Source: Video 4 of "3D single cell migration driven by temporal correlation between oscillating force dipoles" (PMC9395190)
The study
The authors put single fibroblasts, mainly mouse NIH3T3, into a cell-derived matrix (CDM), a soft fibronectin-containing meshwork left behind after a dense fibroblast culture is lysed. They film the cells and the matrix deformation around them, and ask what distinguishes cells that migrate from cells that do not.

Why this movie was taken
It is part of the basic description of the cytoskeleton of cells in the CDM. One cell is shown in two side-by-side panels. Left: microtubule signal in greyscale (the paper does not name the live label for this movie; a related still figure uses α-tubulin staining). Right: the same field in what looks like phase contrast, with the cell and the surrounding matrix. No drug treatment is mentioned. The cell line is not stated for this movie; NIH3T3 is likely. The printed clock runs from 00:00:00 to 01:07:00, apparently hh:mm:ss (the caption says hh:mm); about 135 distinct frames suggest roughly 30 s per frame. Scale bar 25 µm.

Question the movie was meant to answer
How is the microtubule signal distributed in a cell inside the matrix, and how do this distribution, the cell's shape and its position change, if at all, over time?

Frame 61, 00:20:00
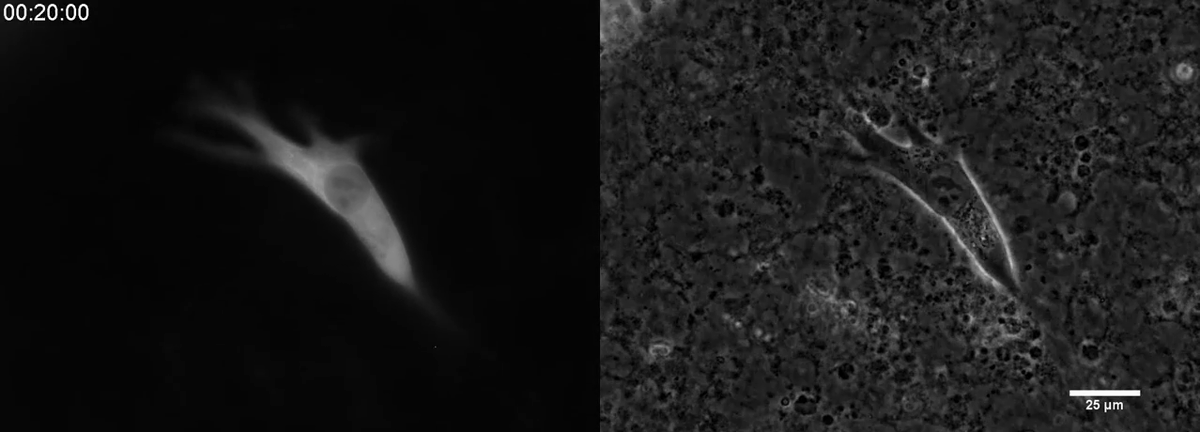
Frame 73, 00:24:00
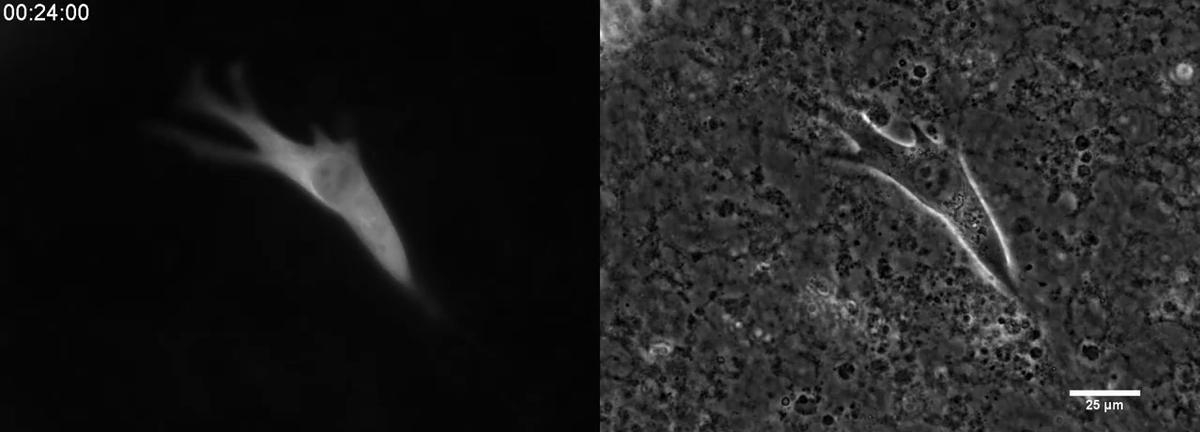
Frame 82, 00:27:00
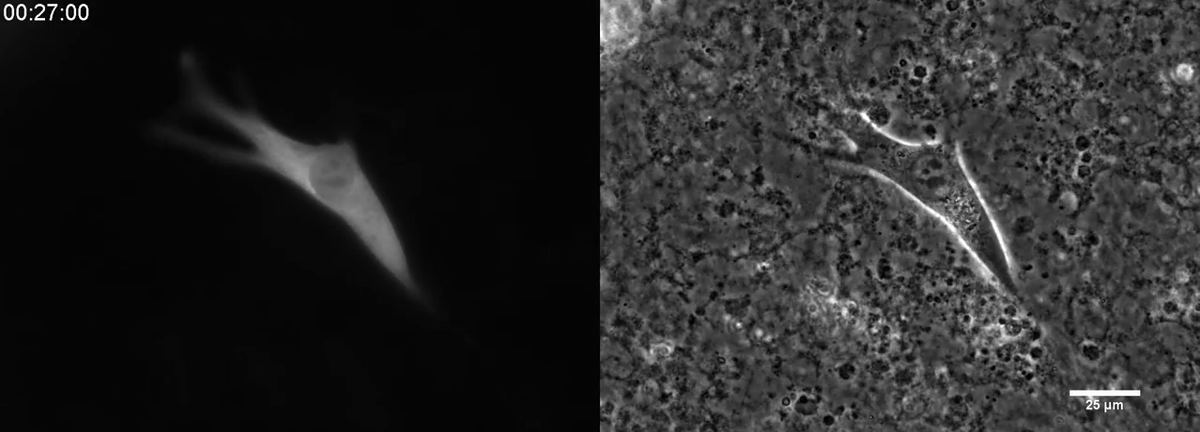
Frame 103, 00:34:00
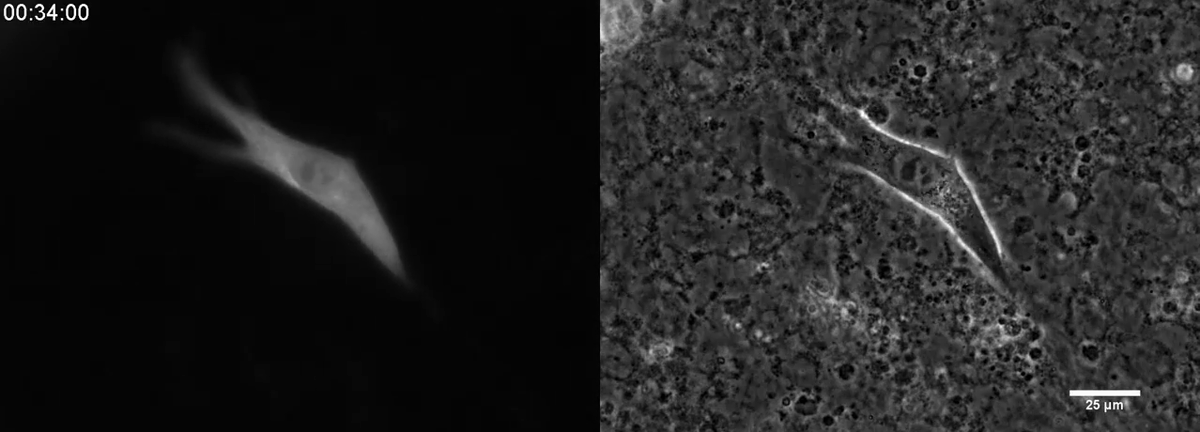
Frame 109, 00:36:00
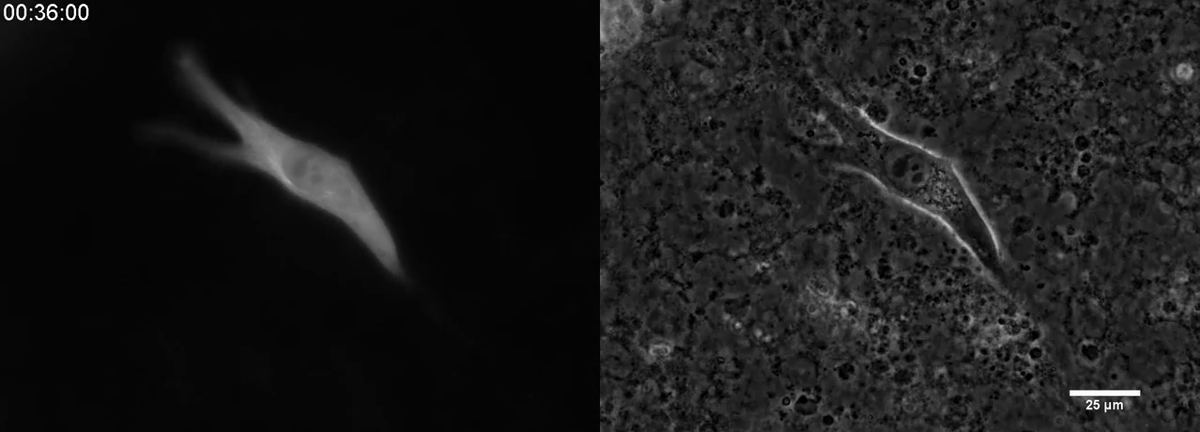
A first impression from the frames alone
The nucleus makes close to a full one-way revolution, including a second slow turn that the notes and summary missed. Seen: the long nucleolus faces the front at 20:00-21:00, lies on the outer side at 24:00, faces the rear at 27:00 and lies on the inner-front side at 30:30-36:00. Between about 36:00 and 43:00 the line joining it to the smaller nucleolus turns again in the same sense, by my estimate about 50 degrees, and by 47:30 it resembles the arrangement at 17:00. This corrects the summary, which has rotation ending at 31:00 and the advance resuming without turning. The nucleus still moves forward during the second phase, so turning and advancing can occur together. Established: nuclear rotation is known in cultured fibroblasts, and dynein is one reported driver. Inference: a torque of constant sign acts for over 20 minutes, fast and then slow, which suggests a lasting left-right asymmetry in the cell rather than random fluctuation.

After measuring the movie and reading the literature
Nucleus turns once around inside a crawling fibroblast
In the one fibroblast filmed here crawling through soft matrix, the nucleus made one nearly complete turn in a single direction within about 24 minutes, most of it in about 10 minutes, while the cell itself hardly turned.

What cannot be tested comes first: this is one cell and one event, without z-stacks, a nuclear marker or drugs, so cause, recurrence and handedness bias remain open. Of five other movies opened, one could be judged by eye, Video 7, and it shows no turning over about 24 minutes.

The turn itself is seen clearly. The nucleus holds three dark bodies, taken as nucleoli, that can be followed through every distinct 30-second frame. The line from the long to the small one rests near 60 degrees until 17 minutes, turns clockwise on screen by about 355 degrees, and rests again from 43 minutes. Matching the whole dark pattern, without naming any body, agrees within 11 degrees in ten of ten frames of the microtubule panel. The phase panel agrees within 25 degrees in eight of ten and fails in two. Step-by-step registration gave less: 320-330 degrees with the better mask, and 182-230 with a mask that included the still surround. The bodies keep their handedness, the cell's long axis shifts only 12 degrees the other way, and the field does not drift.

Two corrections to the reader. The turn between 36 and 43 minutes is about 32 degrees, not 50. And it is not a separate second event: slow turning follows directly from the fast part, with a pause at 35-38 minutes.

Turning and advancing can coincide, as the reader said. Forward movement was about 1.3 micrometres per minute at 21-24 minutes, when average turning was fastest, and near zero at 24-30.5 minutes. These speeds use the midpoint of two nucleoli and are approximate. The bright microtubule patch ahead of the nucleus did not follow the turn; its angle drifted modestly the other way while the nucleoli turned about 296 degrees. That the nucleus slips past this patch is seen; which motors turn it is untested.

A lasting left-right asymmetry is not established. One turn, with rest before and after, is also expected from chance symmetry breaking, as in the achiral model that PMC12387757 attributes to Kumar et al..

The source passages read and Figure 1, including panel d, do not report rotation; the reporting form has no match; the other figures were not opened. The nearest opened paper shows nuclear rotation in Caco-2 cells on glass. I recall, but could not open, a report of dynein-driven rotation in moving fibroblasts. What remains new is one well-tracked episode in soft matrix: a new case of a known behaviour.

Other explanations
Swapped nucleoli: against, identity-free matching agrees and 30-s steps are continuous; <5%. Nucleoli drifting in a still nucleus: against, three bodies keep approximate spacing and handedness; <5%. Out-of-plane tumbling: some tilt is possible since focus changes and separation shortens to 18 px in the fast turn, but handedness never inverts; tilt alone <5%. Whole-cell or image rotation: excluded (body axis 12 deg the other way, drift <=2 px). Late turn as noise: 32 deg against SD 1.3-2.6, and MT matching moves 320 to 350 deg between 36 and 43 min; <5%. Random rotational fluctuation: unlikely for the fast 284 deg, not excluded for the later 63 deg (30-43 min). Rolling along one cell side, or torque from retracting side branches: about 15%; no test run, and forward travel at 21-24 min leaves it open. Spontaneous symmetry breaking without lasting asymmetry: equally consistent with a one-way turn.

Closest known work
PMC12387757 (opened by passages): isolated Caco-2 epithelial cells on coated glass show sustained clockwise nuclear rotation with circulating cytoplasm, attributed to dorsal actomyosin, n = 22 cells in one plot. Same: one-way nuclear rotation in single cells. Differs: epithelial, flat, not a crawling fibroblast in matrix. What is left as new relative to it: one episode in one crawling fibroblast in soft matrix, with the nucleus turning past a microtubule patch that stays in front. It describes Kumar et al. 2014 (Actomyosin contractility rotates the cell nucleus; not opened) as an achiral active-fluid model with one-way rotation by spontaneous symmetry breaking. From memory, a lead and not a test: Levy and Holzbaur 2008, dynein drives nuclear rotation during forward progression of motile fibroblasts; a guessed id, PMC4067149, is not in the open collection and a title search did not return it. If remembered correctly it covers most of what is left. PMC12582641 (not opened, abstract): cell-body rotation in keratocytes, a rolling type.

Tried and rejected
First chained rigid registration (20 px radius) gave 182/230 deg and was rejected because the stationary surround was in the mask; replaced by dark-body matching. My draft said forward travel stalls with the turn; narrowed, because speed was 1.3 um/min at 21-24 min. The nuclear centre is the nucleolar midpoint, which circles with the nucleus if off-centre, so speeds during the turn are approximate and the stall at 24-30.5 min is provisional. My draft also said the patch angle stays at 175-215 deg; its mean in fact drifts to 152 deg by 30:30 and the measure is unreliable at 32-35 min. Not run: tracking of the true nuclear outline, centrosome tracking, testing after 47:30.

